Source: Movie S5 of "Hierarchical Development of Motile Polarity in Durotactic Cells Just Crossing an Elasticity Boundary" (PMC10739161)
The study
The authors culture NIH/3T3 mouse fibroblasts on photocured styrenated gelatin gels carrying a square stiff domain (400 × 400 µm, about 300 kPa) on a softer base (about 35 kPa). They study cell shape, migration and focal adhesions where the stiffness changes.

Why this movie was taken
It shows cells at the soft-stiff boundary of a patterned gel; the companion movies show cells on gels of uniform stiffness. The cells stably express paxillin, a focal adhesion scaffold protein, fused to the yellow fluorescent protein Venus. The image is a single greyscale channel, apparently Venus-paxillin fluorescence, though the caption does not say so. A printed vertical white line separates the side labelled Soft (left) from the side labelled Stiff (right). The real stiffness change is a gradient spread over roughly 50 µm, not a sharp line. The clock, in minutes ("m"), runs from 0 to 44 over 12 frames, about 4 min apart if evenly spaced. No scale bar is shown.

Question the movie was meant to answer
How do the position, shape and paxillin-labelled adhesions of a cell at the boundary behave over time?

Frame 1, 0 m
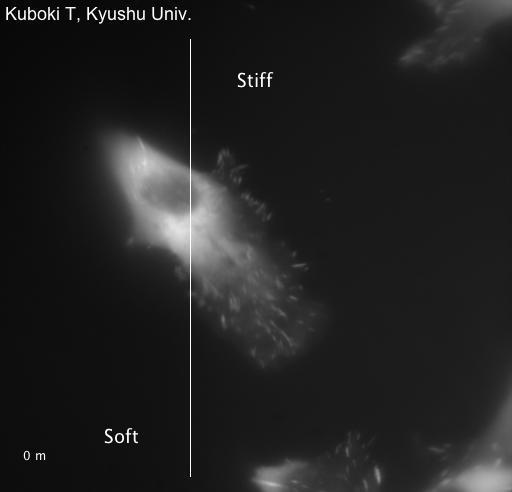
A fibroblast straddles the stiffness boundary, with its nucleus mostly on the soft side and a broad, thin protrusion spread over the stiff gel. It grips the gel through focal adhesions, where integrins bind the matrix and paxillin, with talin and vinculin, helps link them to actin. In fibroblasts generally, actin polymerization pushes the edge forward and small adhesions form beneath it. Those that bear myosin II tension grow and elongate, while the others disassemble. A stiff matrix resists the pull, so force builds and adhesions tend to stabilize, which is one basis for durotaxis, migration toward stiffer ground. The experiment asks whether this cell's two ends will behave differently.

Venus-paxillin already shows an asymmetry: many short streaks lie under the stiff-side protrusion and along its outer margin, many roughly aligned with the cell's long axis, as expected if stress fibers pull on them. The soft side tapers and has only a few visible adhesions, including a thin streak near its tip. Bright cytoplasmic paxillin in the thick cell body, which outlines the dark nucleus, could hide others there. The shape suggests a front on the stiff side and a rear on the soft side, but one frame cannot establish direction of travel.

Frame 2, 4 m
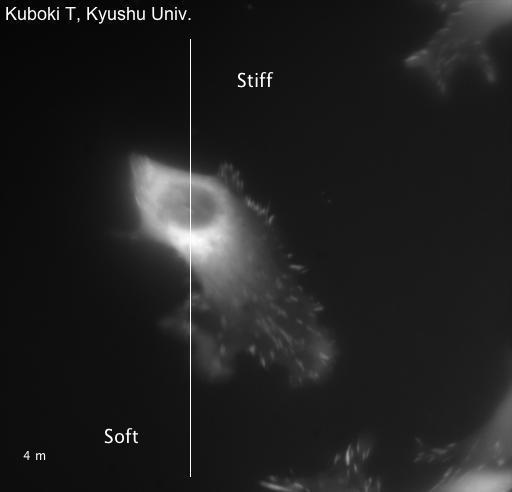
The cell is moving onto the stiff gel: its soft-side rear retracts while its front advances, which supports the front-rear reading from the first frame. The tapered tail has pulled in, and the nucleus has followed and now straddles the boundary. The paxillin streak near the old tail tip is gone, as expected if that adhesion disassembled or was torn loose, although a change in focus could contribute. Myosin II contraction probably drives this retraction, pulling against adhesions that hold better at the front.

Several adhesion clusters along the stiff-side margin stay almost in place as the body moves past them, so they appear to act as anchors. The uppermost group has drawn inward, suggesting sliding or turnover there. New paxillin spots lie near the advanced front. The cell has also put out a second, faint lobe that reaches back over the soft side. It lacks distinct streaks, so it may be a young lamellipodium or a ruffle lifted off the gel; protrusion is not confined to stiff ground.

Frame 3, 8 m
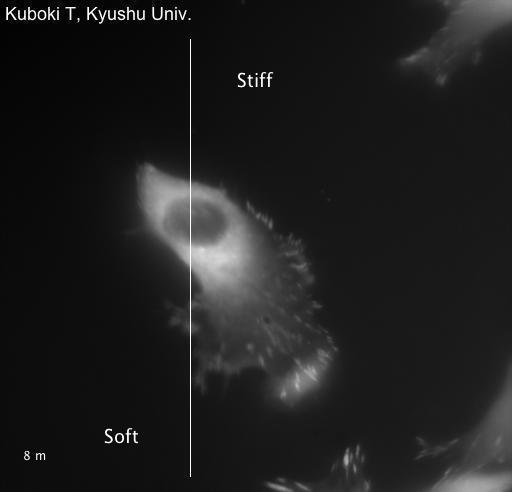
The cell keeps moving forward, renewing its grip on the stiff side while its soft-side tail shortens. Its nucleus still straddles the boundary and has shifted more along it than across it, so this step alone is weak evidence for durotaxis.

The adhesions turn over from back to front. The uppermost paxillin cluster beside the cell body has gone, while the next cluster stays in place and in focus, so disassembly there is more likely than defocus. Farther forward, the stiff-side margin bulges outward with a new row of short paxillin streaks, and brighter streaks fill the advancing tip. Actin-driven protrusion probably creates these adhesions, and myosin tension may be strengthening those at the tip.

The second lobe has changed on both sides of the line. Its soft-side part has shrunk to a ragged fringe without clear streaks, perhaps because it adhered poorly. Its stiff-side part now joins the main protrusion as a thin sheet with a few faint streaks, suggesting that it has begun to attach.

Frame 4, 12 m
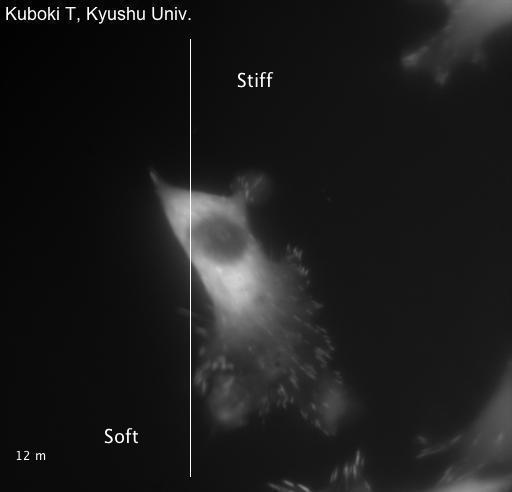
The cell has carried most of its body onto the stiff gel. Its nucleus moved clearly across the boundary as well as along it, and now lies almost wholly on the stiff side, which is stronger evidence for travel toward stiffness than the last step, though still from one cell. The tail tip moved only about a third as far as the nucleus while the cytoplasm behind the nucleus narrowed to a point. A short paxillin streak marks that tip, so a remaining rear attachment probably resists as myosin II pulls the body forward.

The front widened: paxillin streaks now occupy the former notch between its two lobes, and both lobes extend farther with hazy ends, perhaps raised ruffles. Streaks near the old tip are now behind the edge and dimmer, so the strengthening I suggested there did not last.

Along the stiff-side flank, the rearmost adhesion row has gone while part of the next cluster persists. Yet a small new lobe with paxillin streaks has appeared beside the nucleus, so protrusion is not limited to the front. The soft-side fringe is now reduced to faint streaks.

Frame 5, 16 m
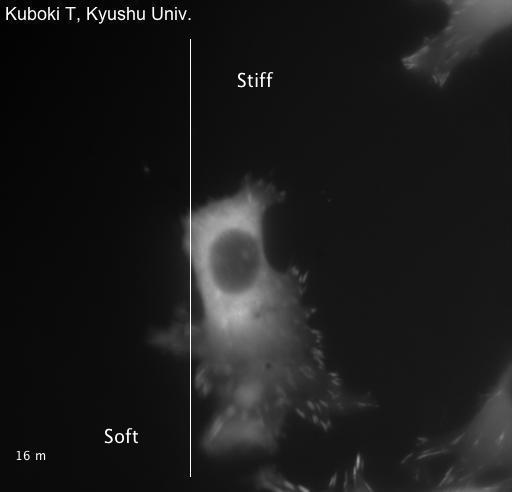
The cell has let go of the soft side at its rear. Its tail, which lagged behind the nucleus over the last step, has now collapsed to a blunt end at the boundary, leaving a small paxillin-positive spot near the old tip. This hold-then-release supports the earlier idea of a resisting rear attachment. Myosin II tension probably broke that link; migrating fibroblasts often leave membrane and integrins behind in this way. The nucleus is now wholly on the stiff side and elongated along the boundary, perhaps because the oblique pull of the tail is gone.

The cell has not stopped probing soft ground: a faint lobe without clear streaks reaches back across the line where the earlier fringe faded, and a low fringe edges the blunt rear.

At the front, one lobe extends as a hazy sheet, while the other has thinned to a spike. The adhesions between them have divided in fate: those beside the hazy sheet have dimmed, while a cluster at the base of the spike remains as sharp paxillin streaks, so the cell keeps a firm grip there as its edge is remodelled. The stiff-side flank lost its rearmost streaks, but those just ahead persist, with the free edge curving inward behind them, as if they anchor it under tension.

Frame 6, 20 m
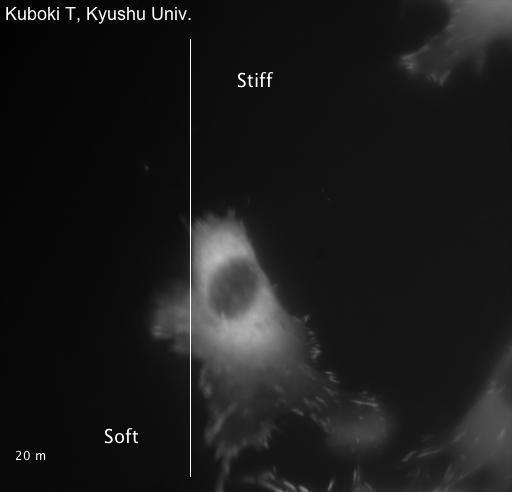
The fibroblast keeps crawling on the stiff side, but now travels along the boundary rather than farther across it. Its nucleus moved forward with almost no gain in distance from the line, so this step adds little support for durotaxis. The rear contracted behind it: the small lobe that had formed beside the nucleus has been pulled in, leaving a few faint paxillin spots and a frayed edge, probably retraction fibers.

The soft-side lobe has thickened and merged with the cell body, and its tip now carries short paxillin streaks. Soft gel can therefore support at least early adhesions; whether they last is the useful test.

At the front, the former spike has broadened into a rounded, hazy lobe around streaks near its old position, suggesting that those adhesions supported new protrusion. The other lobe has changed from a hazy sheet to a ragged, streaked end with a thin process, perhaps as it settled or partly retracted. Along the flank, the rearmost adhesions are gone while those ahead persist, and the edge between rear and remaining anchors has straightened, consistent with tension.

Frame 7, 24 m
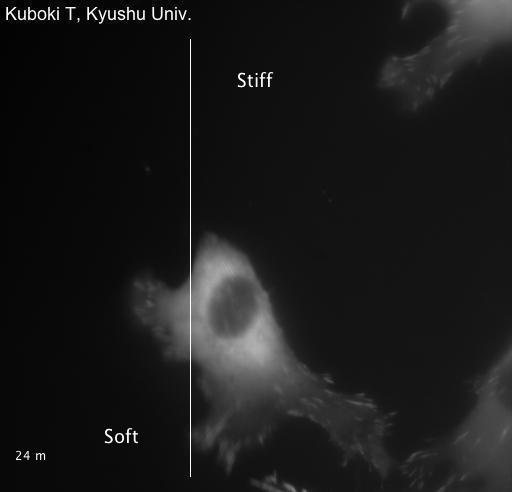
The fibroblast now strengthens its hold at two opposite ends, one on each substrate. Its soft-side lobe has pushed farther out and carries a field of paxillin spots and short streaks, so the soft gel supports more than a transient probe. The earlier tip streaks cannot be matched confidently, so this may be renewal rather than persistence. The nucleus again advanced along the boundary without moving farther from it, perhaps because the lobes pull in competing directions.

On the stiff side, the hazy front lobe has become a longer, flat extension with sharp paxillin streaks, which suggests a raised sheet settled and attached. Some streaks near its outer edge persist while new ones lie beyond them. The other front lobe lost its thin process but widened toward the boundary.

Behind, the rear narrowed to a point and shed its frayed edge, and the rearmost flank adhesions disappeared while the cluster ahead survives, continuing the back-to-front turnover. Myosin II contraction probably drives this retraction.

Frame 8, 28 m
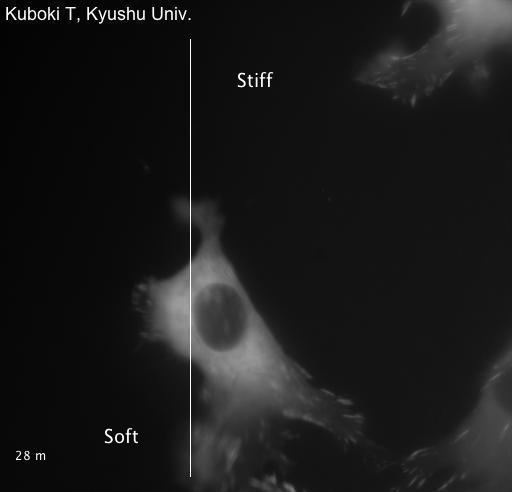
The fibroblast has partly reversed: its nucleus, still on the stiff side, moved back almost to the boundary as well as forward along it. This step runs against durotaxis. Thick cytoplasm has filled the base of the soft-side lobe, whose outer limit held nearly still with paxillin streaks along it. Over this step soft-gel adhesions therefore seem able to hold while the body shifts toward them, probably under myosin II tension, though loss of the opposing pull on the stiff side could contribute.

The long stiff-side extension shortened, leaving a faint strand, perhaps a retraction fiber. Its outer streaks are gone, with others now nearer the body through sliding or replacement, so the attachment I inferred at 24 m did not secure the whole tip. That tip had come close to a neighboring cell, making contact inhibition of locomotion a possible trigger instead of stiffness, though contact is not resolved.

The pointed rear has put out a hazy, forked lobe across the boundary, without clear streaks, so protrusion has resumed there. The front lobe nearer the boundary also lengthened and blurred, and its hazy margin now laps onto soft gel, so the cell reaches toward softer ground at three places.

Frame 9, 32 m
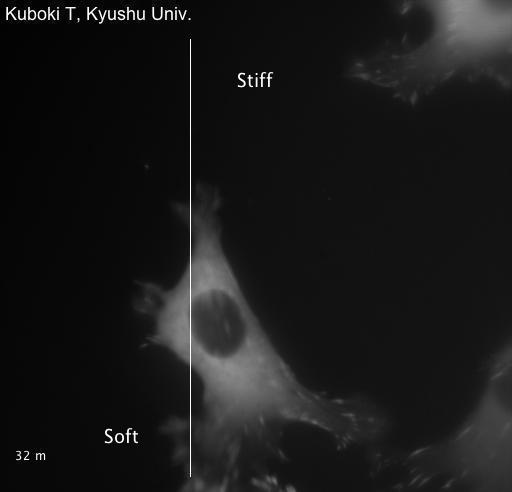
The fibroblast redistributes its soft-side grip toward the corners of that lobe rather than letting go. Between the corners most paxillin streaks have gone and the edge has drawn inward. The rearward corner is now a thin, looped remnant that still reaches as far as before and carries a few dim spots, while the forward corner holds brighter streaks than at 28 m. Myosin II contraction probably pulled the edge in between the adhesions that held.

The nucleus edged slightly closer to the boundary and forward along it, as expected if those remaining soft-side adhesions still resist the pull toward stiff ground.

On the stiff side, several distal streaks stayed in place while the rearmost flank streak faded and the edge there curved inward. A faint sheet now spreads beyond them, alongside the neighbor but away from the earlier site of near-contact, so contact inhibition remains a possible reason for the earlier shortening: the cell may have redirected its front. The rear lobe lengthened, its neck thickened, and it gained fine streaks, perhaps early attachment. The hazy front lobe now reaches farther onto soft gel, as two faint projections.

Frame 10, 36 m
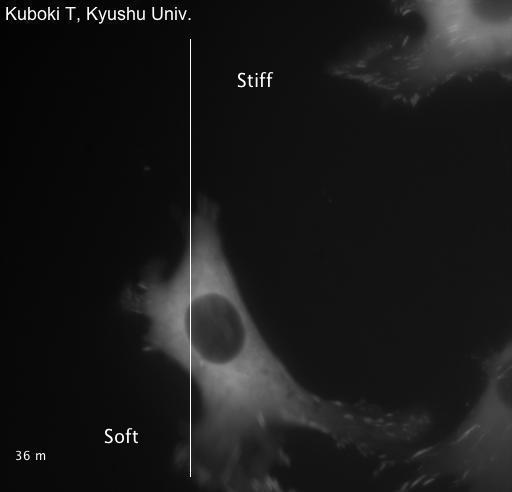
The fibroblast renews the rearward corner of its soft-side lobe while extending farther over stiff gel. Thick cytoplasm has filled the base of the looped remnant, whose tip now extends slightly farther and carries short paxillin streaks, one of them bright, and a bright streak still marks the forward corner. Renewed actin protrusion probably seeded the new adhesions. The nucleus moved forward along the boundary and now slightly overlaps the line, so the body continues the slow drift against the durotactic direction, perhaps drawn by tension through this lobe.

On the stiff side, the faint sheet has lengthened past the neighbor's near edge and filled with paxillin spots and short streaks, suggesting that it settled and attached, while two brighter streaks at its base have held their place since 28 m. It extends beside the neighbor rather than back to the earlier near-contact site, so it does not settle whether contact caused the earlier shortening. The flank behind remains concave between adhesions, consistent with tension.

Elsewhere, the rear lobe shortened and its soft-side fork nearly vanished, while the hazy front lobe partly withdrew from soft gel; neither appears to have attached firmly there.

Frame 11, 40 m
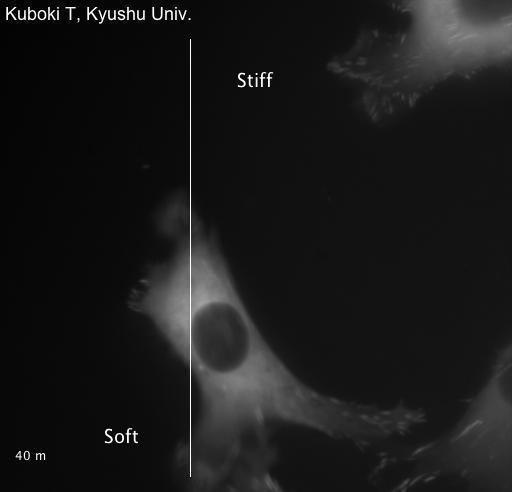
The fibroblast gives up one of its two soft-side holds and its body shifts slightly back toward stiff ground. The paxillin streak at the soft lobe's forward corner is gone, and the edge there has become a smooth oblique line. Myosin II tension probably straightened it once that adhesion disassembled or tore. The nucleus moved forward along the boundary and now just clears the line. Release may have eased the drift I noted at 36 m, but timing alone cannot prove it.

The rearward corner still grips: its tip streaks are sharper and its outer limit withdrew only slightly, so soft-gel adhesions differ in fate even within one lobe.

The stiff-side extension has narrowed, and many of its scattered paxillin spots have given way to streaks concentrated near its tip, several along its axis. This is consistent with tension-driven maturation, though individual adhesions cannot be matched.

The rear's stiff-side tip shortened while a new hazy lobe without streaks reached over soft gel, so probing there continues.

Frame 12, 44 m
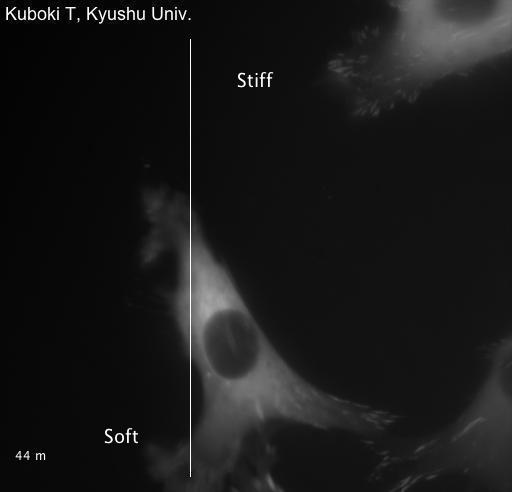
The fibroblast loses its last clear adhesion on the soft-side lobe, and its body shifts onto stiff ground. The paxillin streaks at the rearward corner are gone and the lobe has collapsed nearly to the boundary, leaving faint strands toward its old tip, probably retraction fibers. The nucleus moved away from the line, somewhat more than along it. This larger shift strengthens the 40 m idea that soft-side grip was restraining the body; myosin II tension probably drove both movements. It brings the nucleus back only to about the distance from the line that it held from 16 to 24 m.

The stiff-side extension also shortened, so its grip was not fixed either. Paxillin streaks still cluster near its withdrawn tip, through sliding or replacement.

The cell has not abandoned soft gel: the rear lobe spreads into a ragged fork there and the hazy front lobe reaches farther across, both without clear streaks. Over 44 minutes the nucleus moved from mostly soft to wholly stiff ground, with a slow drift back toward the line in between. That is compatible with durotaxis, but one cell cannot establish it. A neighbor lying wholly on stiff gel has meanwhile spread its adhesive front toward the boundary since about 24 m, so advance here is not always toward greater stiffness.

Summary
A fibroblast crawls by pushing out actin-rich edges, gripping the gel through integrin adhesions that contain paxillin, and pulling on them with myosin II. In other work, adhesions stabilize more easily on stiff matrix (PMC7482025), and 3T3 fibroblasts on gels of this kind move toward the stiff side where the stiffness gradient is steep enough (PMC3798417). Here, Venus-paxillin shows where this cell gripped; actin, myosin and force were not imaged.

At 0 m the nucleus lay mostly on the soft side, with most visible adhesions under a stiff-side protrusion. By 12 m the nucleus was almost wholly on the stiff side, and by 16 m the soft-side tail had released. The nucleus then moved mainly along the boundary. From 20 to 28 m a soft-side lobe gained paxillin streaks, and from 24 to 36 m the nucleus drifted back toward the line, mostly by 28 m, until it slightly overlapped it. The lobe's grip concentrated at its two corners at 32 m; one let go by 40 m and the other by 44 m, as the nucleus moved away again, only regaining the distance it had from 16 to 24 m. Stiff-side adhesions also turned over, but the cell kept some there throughout. Protrusions without clear streaks still reached onto soft gel at the end.

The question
The movie answers this partly. The cell body moved from mostly soft to stiff ground by 12–16 m and then gained no further distance from the line. The cell went from tapered (0 m) to shorter and more compact (16 m) to branched over both sides (from 28 m). Adhesions persisted as a population on the stiff side, with some streaks holding their place for at least 8 min. On the soft side they were fewer, but paxillin streaks stayed near the same places at 24, 28 and 32 m, so the movie does not show a clear difference in lifetime. Four-minute sampling and cytoplasmic paxillin prevent a reliable measurement. The crossing fits durotaxis, but one cell already polarized toward the stiff side at 0 m cannot show that stiffness set its direction. A neighbor wholly on stiff gel spread its front toward the boundary from about 24 to 44 m, and other cells came close to this cell's front, so persistence and contact could also steer movement. In a companion movie on a uniform gel, a cell also gained and lost long protrusions within minutes, so such turnover does not need a stiffness boundary.

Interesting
The nucleus looks about a quarter larger at 36–40 m than at 16 m, when its outline was already sharp, with a faint line inside. It may have flattened: in stretched fibroblasts, actin cables over the nucleus flatten it, enlarge its projected area and leave grooves (PMC5730574). The line could instead be paxillin in an adhesion or fiber above or below the nucleus, since similar streaks cross the nucleus and line up with streaks outside it in a companion cell. Confidence is moderate for the enlargement, low for its cause. Confocal stacks with lamin and actin markers would test this.

The cell left a small paxillin-positive spot near its old tail tip, fixed in place from 16 m and still visible at 44 m. It may be a torn adhesion, a membrane remnant or a migrasome, a vesicle left on retraction fibers by migrating cells (PMC11473597). Confidence is high that it persists, low about its nature. Integrin and membrane markers would identify it. A withdrawing tail in a companion movie on a uniform gel also leaves faint specks, so such remnants do not need a stiffness boundary.

After crossing, the nucleus travelled along the boundary, perhaps because opposing lobes pulled on it within the roughly 50 µm gradient. Its drift toward soft ground while the soft-side lobe gripped, and its return as that grip failed, fit this idea, but the stiff-side extension changed length too. Confidence is low. Traction maps, laser cutting of one lobe, and many tracked cells with mapped local stiffness would test this.

